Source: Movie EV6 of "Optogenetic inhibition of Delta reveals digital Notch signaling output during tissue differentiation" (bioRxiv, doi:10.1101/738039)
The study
The authors replace endogenous Delta with a version carrying the light-sensitive CRY2 tag (opto-Delta), use blue light to perturb Notch signalling in living embryos, and follow transcription of the Notch target gene sim.

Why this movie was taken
It is one of a series in which signalling is allowed for different times before blue light is applied. By its caption, this Delta::CRY2 embryo had 5 min of signalling from the onset of nuclear cycle 14 before photo-activation; the frames carry no condition label. The embryo, mounted ventro-lateral side to the coverslip, carries a sim-MS2 reporter and MCP-GFP (grey); MCP-GFP binds nascent sim-MS2 transcripts, so a bright nuclear spot marks a site of active transcription. Single panel; each frame is a maximum projection of 63 confocal slices 0.4 µm apart, every 30 s. The printed clock (min:s) runs from 00:00 to 11:30, counted from the start of acquisition; imaging was continued until the onset of ventral furrow formation. Scale bar 10 µm.

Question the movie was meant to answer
With this signalling time, how do the number, position and brightness of sim transcription spots behave over time?

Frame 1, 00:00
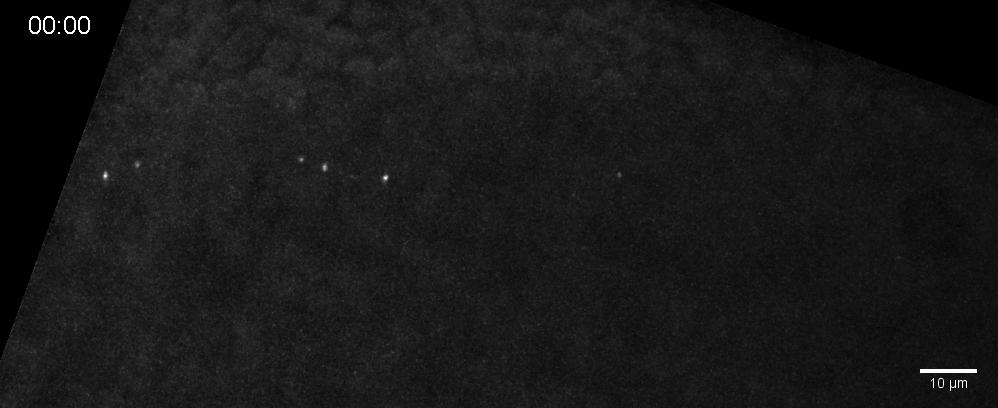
Cells in this nuclear cycle 14 blastoderm are dividing the ventral side into tissue types. The mesectoderm is normally a one-cell-wide row along each edge of the mesoderm, marked by sim. Known work gives the logic: Dorsal and Twist supply activating input, Snail represses sim in the mesoderm, and Su(H) holds it off elsewhere until Notch relieves that repression. Delta on the neighbouring mesoderm triggers this. Its endocytosis pulls on Notch, and the cleaved Notch intracellular domain enters the nucleus and turns Su(H) into an activator.

Here, blue light acts on the CRY2 tag to perturb Delta after about 5 min of signalling. Exciting MCP-GFP also needs blue light, so imaging probably keeps CRY2 active. The clock probably does not start with the perturbation: imaging stops as the furrow begins, normally about 50 min into nuclear cycle 14 (PMC9183233), so 00:00 probably falls near 40 min, if development ran at the usual pace.

A few nuclei are transcribing sim: about six MCP-GFP spots, three or four bright and the rest faint, lie roughly along one line, as expected for a mesectoderm row. The row is patchy, with gaps several cell widths long. In unperturbed embryos sim starts across the whole row within about 10 min, from roughly 30 min into the cycle, and stays on (PMC6706658, PMC8543148). A row this incomplete so late fits weakened Notch input. Whether more nuclei join or these fall silent is the test.

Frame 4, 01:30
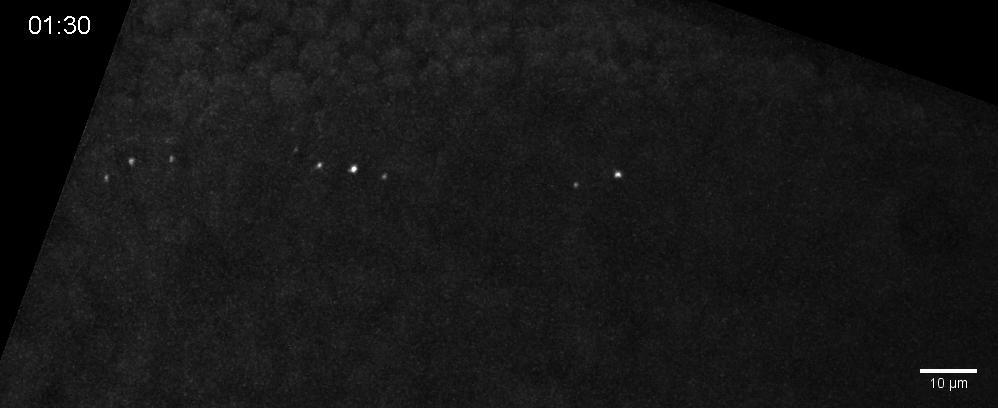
Mesectoderm nuclei are still joining the sim-active row, even though light is probably already acting on Delta. Active sites rise from about six to nine. The three newcomers are detectable by 00:30, each roughly 5–9 µm, or one to one and a half cell widths, from an active neighbour, so they extend existing groups within the row. One of them, filling a gap in the middle group, becomes the brightest by 01:30, and the isolated faint site also brightens strongly.

Such climbs over a minute or so fit polymerases accumulating on a newly active gene. The cause is open: residual Delta activity could be raising Notch intracellular domain slowly to the sim threshold, or domain made before the light could persist, which is harder to sustain if the light came long before imaging.

Meanwhile, three sites active at the start have dimmed, including two of the brightest. Each locus follows its own course, so this could be bursting, weak Notch input, or both. A stretch several cells long remains silent.

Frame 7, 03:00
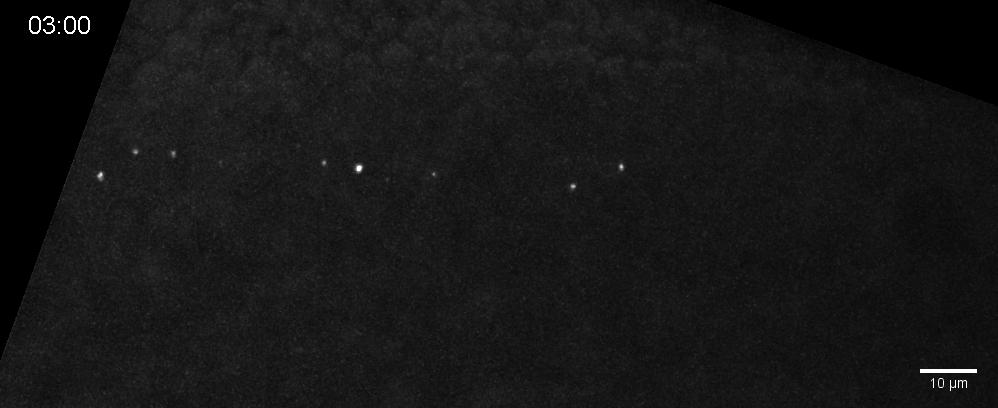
Sim-active nuclei are now turning over more than spreading. About eight sites are clear at 03:00, against nine before, plus two or three barely detectable ones. One nucleus has switched sim on within the long silent stretch: its MCP-GFP spot is barely there at 02:00, then holds by 02:30, about one to one and a half cell widths beyond the middle group. Its neighbour in that group fades steadily to almost nothing, as does the faint site at the group's other end. A very faint spot beside the group of three at 03:00 may be another recruit.

The brightest middle nucleus stays strong while an adjacent one dims. The outermost nucleus of the group of three brightens sharply, and within the separate pair one rises as its partner falls. A uniform loss of Notch input should lower them together, so locus-by-locus bursting or unequal Notch intracellular domain fits better. The two may be linked: unperturbed sim reporters are sustained rather than visibly bursty, and more intracellular domain lengthens or strengthens each burst (PMC6706658), so weak input could shorten them. Polymerases take roughly 2 min to cross such reporters in that work, so the rising sites are probably still initiating.

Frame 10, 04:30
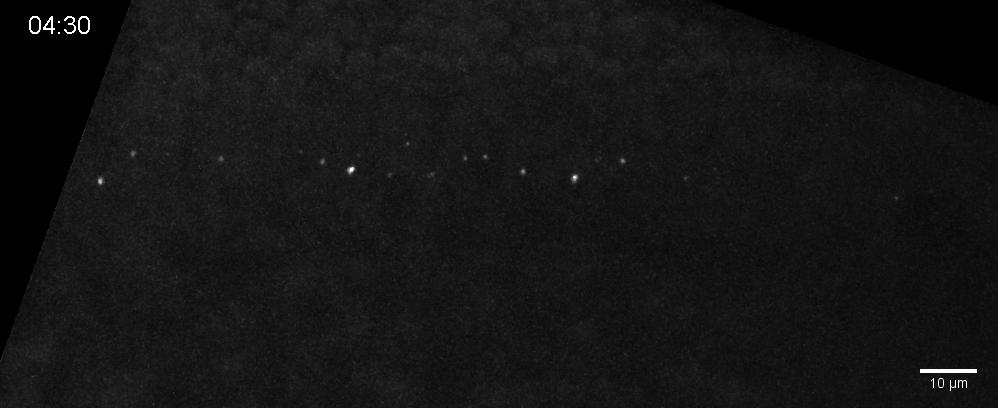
Recruitment now outpaces loss, so turnover at 03:00 was not the start of shutdown: detectable sim sites rise from about eleven to seventeen, though many of the new ones are weak. Nuclei in the long silent stretch now fire. One appears faintly by 03:30 and strengthens steadily, and two closely spaced sites follow at 04:00. A weak site also flickers on within the separate pair at 03:30. A faint site comes on at 04:00 far along the row, where none was visible before, with a second at the detection limit, then another between them and the separate pair by 04:30. One new site sits just under a cell width off the line, perhaps a stagger in the row.

The third nucleus of the outer group fades to near nothing, while the tentative recruit beside it persists. The brightest middle nucleus stays strong.

Such scattered late onset suggests nuclei crossing an activation threshold at different times, unlike the near-synchronous onset of unperturbed mesectoderm (PMC6706658). Slow build-up of Notch intracellular domain from residual Delta activity would explain it; persisting domain made before the light is also possible.

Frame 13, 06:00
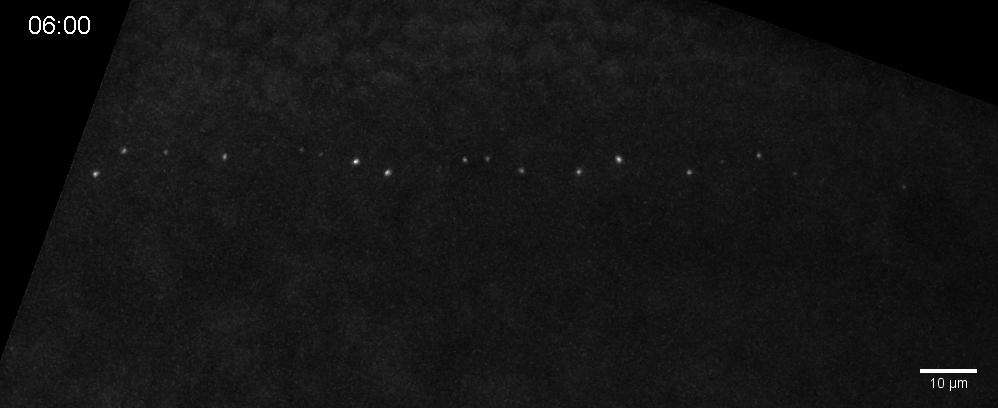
Recruitment has slowed, and the mesectoderm row is holding about the same number of sim-active nuclei, roughly eighteen against seventeen. The row still fills in where it was emptiest: beyond the separate pair, one site appears faintly at 05:00 and strengthens, and a weak one joins at 05:30. A faint site returns or starts near the outer group at 06:00. Meanwhile the off-line site fades through 05:30 and is gone by 06:00, after about 2 min, so it may have been a brief stray activation rather than a stable member of the row, and a weak site in the formerly silent stretch is lost.

Activity also shifts between neighbours. A faint middle nucleus climbs to near-maximal brightness by 05:30 while another fades, and the separate pair swaps ranks. The two brightest sites of 04:30 dim, as the row becomes more even.

Loci that first fire at 05:00 or later were probably initiated well after imaging began, since polymerases cross comparable reporters in about 2 min (PMC6706658). Light on Delta has therefore not prevented new initiation, and synchronous shutdown is not evident; residual Delta signalling or persisting Notch intracellular domain could sustain this.

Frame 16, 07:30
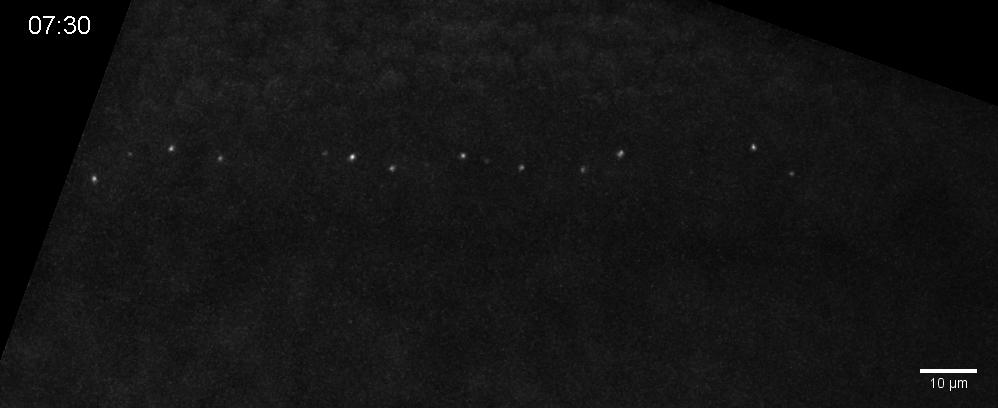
The mesectoderm row has stopped growing and is losing its weakest members, while its strongly active nuclei keep transcribing sim. Detectable MCP-GFP sites fall from about eighteen to fourteen, plus one or two at the detection limit, yet the summed brightness of the spots rises until 07:00 before dropping by about a fifth. Two faint middle sites fade to traces by 06:30, and one of them returns by 07:00. Beyond the separate pair, one late-firing nucleus fades steadily to almost nothing, and the most distant one drops out by 07:30.

This is not a collective shutdown. Two other nuclei in that late-firing stretch brighten, as does a faint nucleus at the opposite end, which climbs to one of the brighter sites by 07:00 as its neighbour fades. One nucleus there dips at 06:30 and recovers within 30 s, which looks like bursting. The bright middle nucleus persists.

Falling Notch input might first silence nuclei with little intracellular domain, leaving others near full output, more like on/off loss than uniform dimming. However, bursting alone, or slight bleaching, could also push weak sites below detection.

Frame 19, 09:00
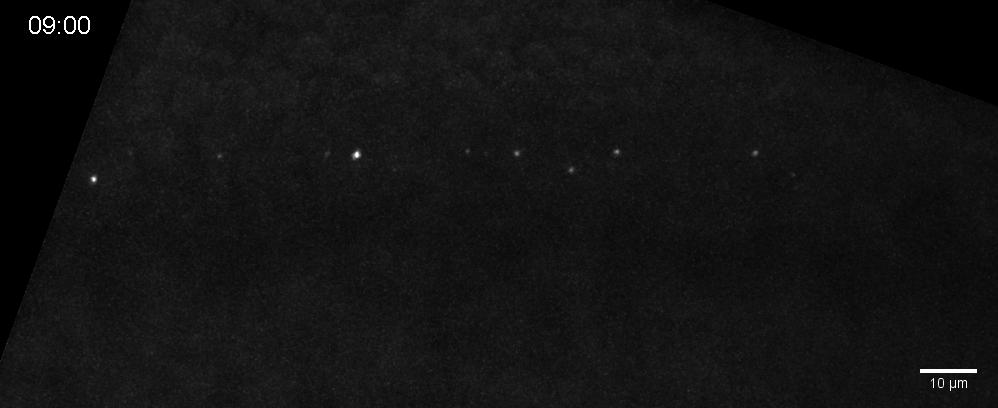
The mesectoderm row is now losing sim transcription broadly, with no new nuclei joining. About fourteen MCP-GFP sites fall to ten or eleven, several of them faint, plus a few at the detection limit, and the summed brightness of the spots drops by about a quarter. Formerly strong nuclei are affected too, which weakens the 07:30 idea that mainly the weakest drop out: one bright site near the outer end dims sharply by 08:00 and is gone by 09:00, and others in the middle group fade to a trace.

Fading over a minute or so fits stopped or reduced initiation while polymerases already on the gene finish and release their transcripts. Falling Notch intracellular domain, letting Su(H) repress again, would explain this, but neither is reported here, and short bursts ending in several nuclei would look similar.

Yet the middle nucleus that was already the brightest gains further, by about a third, and the outermost one also ends brighter. Bleaching alone cannot explain that divergence. These loci are probably still initiating, either because they retain more intracellular domain or because they are in a long burst.

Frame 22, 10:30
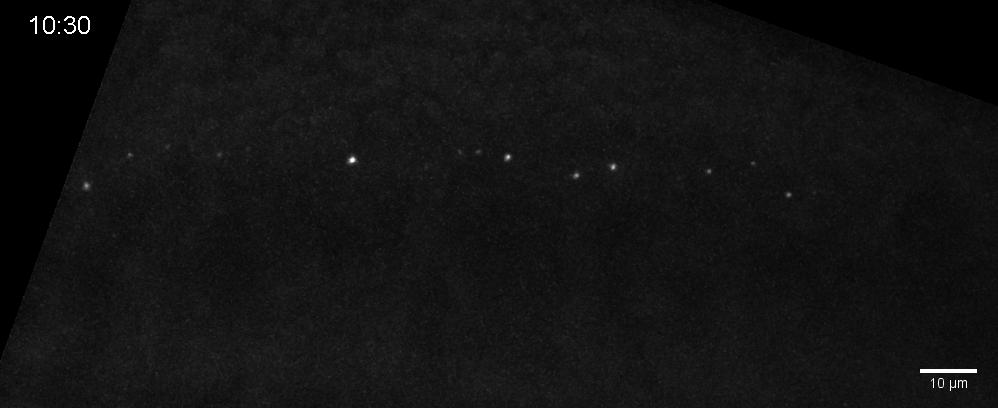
The mesectoderm row has stopped its steep loss and begins to regain weak sim activity, so the broad decline at 09:00 did not run on to shutdown. About eleven clear MCP-GFP sites remain, plus several weak ones, and their summed brightness is up by about a fifth. Activity still turns over: the faint neighbour of the brightest nucleus fades to a trace by 09:30, the outermost nucleus dims markedly, and one site of the far pair fades to a trace by 10:00 and partly recovers while its partner strengthens. Next to that pair, a nucleus with no detectable spot at 09:00 fires by 09:30 and persists. In the outer group, the once-bright site that had gone dark at 09:00 fires again weakly from 09:30, and its neighbour brightens.

The brightest middle nucleus keeps transcribing strongly and another in its neighbouring group brightens, so some loci are still initiating. A locus that goes dark and refires has not been permanently shut off, which favours bursting near threshold on some remaining Notch input.

Sites in the far half of the row shift sideways together, by about 1–3.5 µm, most toward the far end. Nearby blastoderm cells alongside that half move the same way, so this is not particular to the row. It may be early tissue movement before furrowing, though embryo drift could contribute.

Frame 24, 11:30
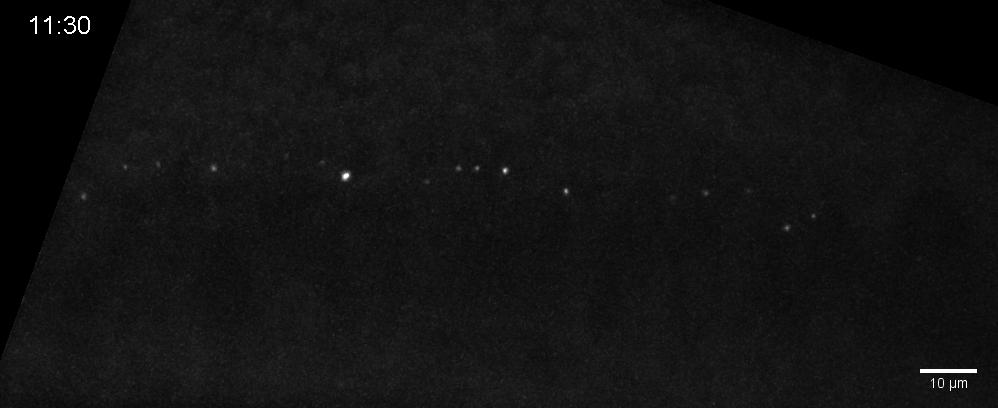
The mesectoderm row enters early tissue movement with sim transcription patchy but still on. About twelve MCP-GFP sites are clear, plus four or five weak ones, so activity is holding near its 10:30 level. The brightest middle nucleus remains strong, two faint nuclei in the next group strengthen, and a barely detectable one near the far end climbs steadily. In contrast, a strong site between the middle and far groups dims only slightly by 11:00 and is absent at 11:30. Polymerases take roughly 2 min to clear comparable reporters (PMC6706658), so a full loss within 30 s is fast for a simple stop in initiation; with one frame, a locus leaving the imaged volume cannot be excluded.

Every tracked site shifts the same way across the row, about 2 µm at the outer end and nearly 6 µm at the far end, faster after 11:00 there. Neighbouring cells outside the row shift about 3 µm too, so a broad sheet is moving. This probably reflects furrowing starting to pull the mesectoderm and ectoderm ventrally, though whole-embryo drift could contribute. In unperturbed embryos, sim output roughly doubles as the mesectoderm starts moving ventrally (PMC9183233); no such jump is visible here by the last frame.

The light has therefore not extinguished sim: the number of active sites peaked near 06:00, then fell to fewer, uneven sites. Residual Delta activity or persisting intracellular domain could sustain them; separating these needs unperturbed and fully blocked embryos.

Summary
The mesectoderm is a row of cells bordering the mesoderm that transcribes sim. In known work, Notch intracellular domain relieves Su(H) repression there, Dorsal and Twist add activation, and Snail keeps the mesoderm off. By its caption, this embryo had 5 min of signalling before light began to perturb Delta, and imaging light probably sustained that perturbation. Furrowing normally starts about 50 min into nuclear cycle 14 (PMC9183233), so the clock probably covers the last minutes before it, well after the light began.

At 00:00 about six nuclei were active in a patchy row. Over the next 3 min nuclei joined and dropped out. Recruitment then accelerated to about seventeen sites at 04:30 and eighteen at 06:00; summed spot brightness peaked at about 07:00. The row lost mainly weak members by 07:30 and strong ones too by 09:00, leaving about ten. Activity recovered slightly by 10:30 and held at about twelve clear sites plus several weak ones at 11:30, as the row and its neighbouring cells shifted sideways. Active loci did not rise or fall together. Residual Delta activity, persisting Notch intracellular domain and bursting could all contribute.

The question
The movie answers this partly. The number of active nuclei rises, peaks near 06:00, falls by 09:00, then partly recovers. Position stays confined to a single slightly staggered row, apart from one off-line site lasting about 2 min, but gaps remain even at the peak. Brightness is heterogeneous: at 09:00 and 11:30 one middle nucleus is strongest while most others are weaker, with no uniform dimming. Unperturbed embryos differ: sim starts across the whole row within about 10 min and is sustained (PMC6706658). Five minutes of signalling, plus any residual activity, is thus accompanied by patchy, unstable sim transcription. Other embryos of the series, whose frames carry no condition label, vary widely: in Movie EV4 the row fills from about six to over twenty sites within 4 min and mostly holds, while Movie EV7 never shows more than about six. The movie alone cannot prove that Delta inhibition causes the pattern, since it is one embryo without a direct measure of that inhibition.

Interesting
1. One middle nucleus stays strongly active from 01:30 to 11:30 while its neighbours switch on and off. It may hold more Notch intracellular domain, which in other work enlarges transcription bursts (PMC6706658), or be in a long burst. Its persistence is clear, the cause is not. Imaging labelled Notch intracellular domain with MS2, or comparing two sim alleles in one nucleus, would separate these.

2. The far half of the row is recruited late, mostly from 04:00, and its most distant sites are among those lost by 07:30. Its cells may receive less signal or cross threshold later along the body axis. Confidence is moderate to low, because embryo curvature could hide weak sites. Unperturbed embryos, and repeats with the far half mounted nearest the coverslip, would test this.

3. Weak loci recover from 09:30 to 10:30 as the tissue begins to move, including one that had gone dark. In unperturbed embryos Notch-responsive transcription roughly doubles when mesoderm invagination starts, also when driven by supplied intracellular domain, so force on the receptor is not needed (PMC9183233). The recovery here could be a weak form of that, or bursting. Confidence is low. Imaging for longer into furrowing, or delaying it with fog mutants, would test whether the recovery follows the movement.

